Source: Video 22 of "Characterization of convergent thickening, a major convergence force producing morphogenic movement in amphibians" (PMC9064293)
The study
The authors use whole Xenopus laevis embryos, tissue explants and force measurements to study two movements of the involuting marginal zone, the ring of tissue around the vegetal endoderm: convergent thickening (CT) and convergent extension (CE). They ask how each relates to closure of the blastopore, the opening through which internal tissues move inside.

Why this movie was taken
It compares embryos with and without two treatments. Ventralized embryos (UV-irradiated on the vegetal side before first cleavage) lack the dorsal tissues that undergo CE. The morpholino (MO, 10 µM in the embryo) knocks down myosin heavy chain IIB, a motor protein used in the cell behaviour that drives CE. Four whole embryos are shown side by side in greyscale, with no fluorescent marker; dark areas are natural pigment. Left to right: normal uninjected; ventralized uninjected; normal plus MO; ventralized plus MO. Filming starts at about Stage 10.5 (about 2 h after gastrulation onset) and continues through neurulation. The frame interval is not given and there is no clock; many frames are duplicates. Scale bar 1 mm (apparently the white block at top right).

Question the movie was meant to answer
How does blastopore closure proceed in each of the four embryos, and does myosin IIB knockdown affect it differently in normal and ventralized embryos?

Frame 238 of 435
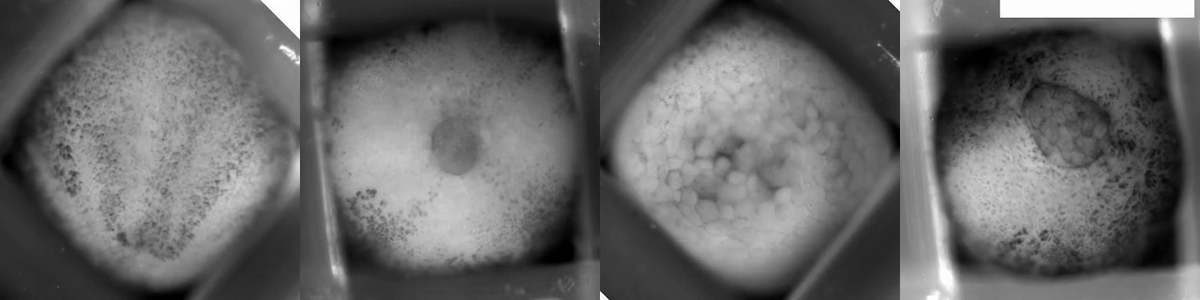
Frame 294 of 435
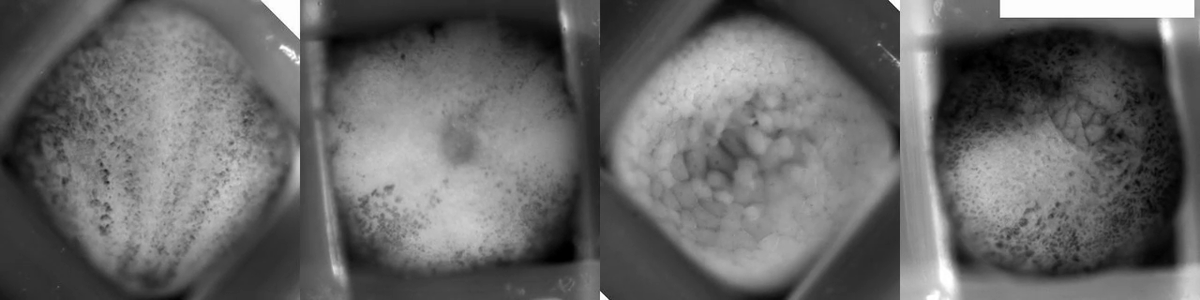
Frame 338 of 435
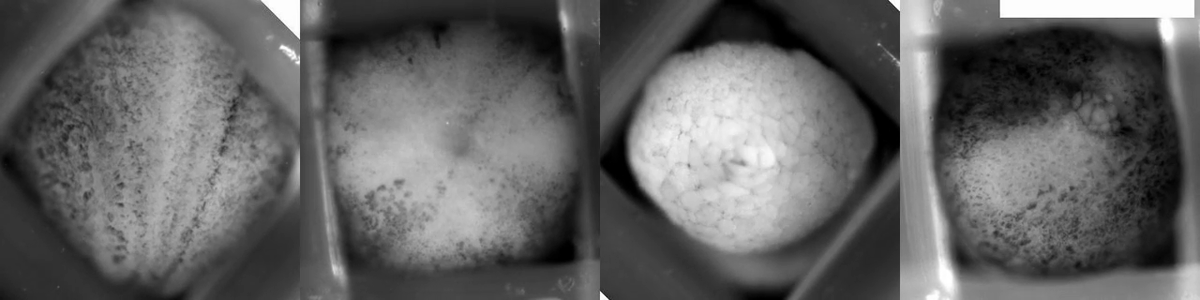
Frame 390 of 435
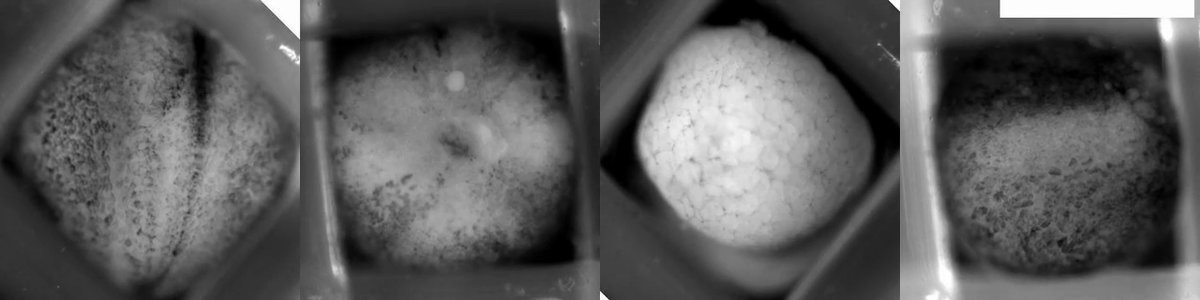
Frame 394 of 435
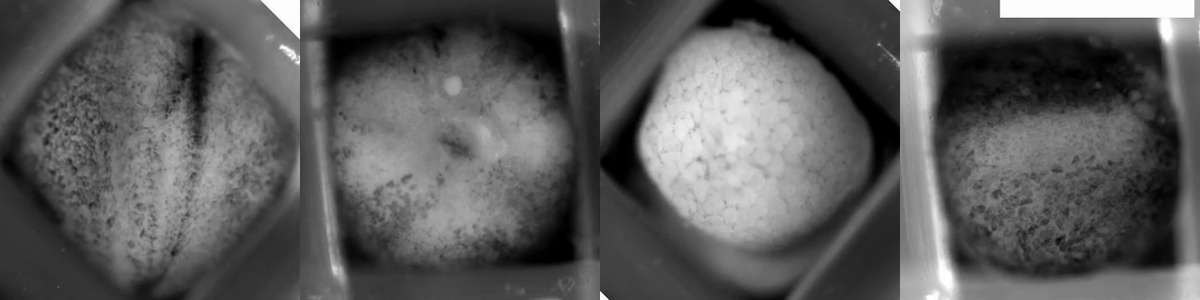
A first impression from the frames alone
Abrupt pull-in and repacking of loosened endoderm into a coherent sheet. Seen: the rounded, pitted mass fills its chamber at 294-297. By 310 it has pulled away from the corners and its cavity has shrunk, and by 338 the cells form a dome with thin borders. Earlier notes place the onset at about 294-296. Inference: the separation was largely reversible, so widespread death or permanent adhesion loss is unlikely, and the sudden onset suggests release of internal pressure or of an outward pull. The central cavity may have opened into the blastocoel or archenteron, but the source is hidden.

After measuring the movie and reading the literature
Swollen frog embryo suddenly shrinks and re-rounds
In the one filmed frog embryo of its kind (myosin IIB knocked down, yolky cells left uncovered), the exposed cell mass slowly spread until it filled its chamber and then, with a sharp onset, pulled in by roughly a fifth to a third in visible area and closed up into a smooth dome; why is not known.

What could not be tested comes first. There is one normal embryo with myosin IIB knockdown, seen from above, without a clock; no fluid, pressure, adhesion or death marker; and I did not track single cells. The cause is therefore untested.

The event itself is real, in 1 of 1 such embryo. Its blastopore narrows slightly, then the lip disperses, and from about frame 200 the exposed endoderm spreads, rounding and separating around a dark pit. The surface expands by a summed 31% over 241-293 until the mass is wedged in the chamber corners. Then the top edge withdraws 12 px by 297, the left and bottom follow by 301 and the right by 303. Central surface flow stays near zero to 297 and then contracts by 3-5% per unique frame, -25% in total by 313, slowing afterwards. The vertical span falls from 274 to 217 px and the horizontal from 277 to 238; a cruder fixed-threshold area falls only 18%. The pit shallows and a bright dome forms. No splice coincides, and the other three panels show no matching rise in frame difference. Rotation is below 0.5%. The ventralized morphant's flow is noisy and also sums negative, so the edges and frame differences carry the comparison.

A stretched mass that suddenly lets go is the best description. Pressure release and loss of an outward attachment are about equally likely. Pressure fits the long expansion, and Xenopus neurulae are known to expel pressurised fluid. Attachment loss fits the edge moving before the centre, and the blurred rim that dims and then reappears at the old lower boundary, though this could be a reflection or the wider lower half. The ventralized neighbour reopens its blastopore and extrudes a pale body at 376-380, but its measurable edges hardly moved and some dimming was shared illumination, so it is weak support.

The reader's view that adhesion was not permanently lost suits the visible surface, but is not shown. Rising into focus would also make packing look tighter, central contrast partly returns later, and loose material appears at the top corner from about 376.

The paper does not mention the event in the passages and figures opened: Fig 7A stops at Stage 14 and Fig 7B scores closure only. Of 8 embryos in two other movies none shows it, but none is a morphant; one dnWnt embryo that failed to close stayed smooth. What remains is one unreported case of a known kind of mechanics. A side view with a cavity tracer, or puncturing morphants before the event, would decide.

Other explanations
(1) Endoderm edge detaches from or slides over the margin, ectoderm or chamber wall, then rounds by cohesion (about 40%). For: corners free in sequence, edge leads centre, rim left behind. Against: does not explain the earlier slow expansion; the rim may be a reflection or the wider lower half. (2) Rolling or lifting (about 8%). Against: rotation <0.5%; lifting toward the lens would not shrink the surface. Some rise into focus is likely and would sharpen borders, so it weakens the repacking reading. (3) Gradual draw-in by the margin (about 7%). Against: sharp sign change. (4) Contraction of dying tissue (about 5%). For: late loose material at the top corner. Against: borders remain coherent to 434. Not tested with a death marker. (5) Splice, focus or display artefact (<2%): excluded by the neighbouring panels.

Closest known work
Nearest opened: PMC10182286 (passages): Xenopus archenteron fluid at about 10 Pa is expelled through the blastopore after stage 20, and inhibiting actomyosin contraction opens it early; it also cites mouse blastocoel swell-leak cycles. Same: release from a fluid-filled embryo with an actomyosin link. Differs: closed blastopore in normal neurulae with visible fluid, not exposed endoderm. What is left as new: one descriptive instance of exposed endoderm spreading, then contracting and closing up, in a failed morphant gastrula. PMC5896886 (passages): breaking IMZ continuity makes closure fail; no collapse described in the passages read. PMC8664257 (abstract only): osmotic inflation-deflation in Hydra spheroids. PMC9064293 is the source. Skoglund 2008, the original myosin IIB morphant paper, was not found, so a description there cannot be excluded.

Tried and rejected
Splice or brightness artefact; rolling; an event shared by all embryos at 294. Repeats in Videos 1 and 23: silhouette drops at 165-169 (normal) and 213-239 (dnWnt) in Video 23 go with the embryo turning its dark side into view. Otsu area after 321 undercounts the shaded right side and was not used. Edge finding had outliers (top 261-277, bottom 337 and 360; right edge 321-331). Edge fits in the ventralized embryo failed at two corners and showed little movement at the other two, so shrinkage there is not claimed. A first flow run returned nothing.

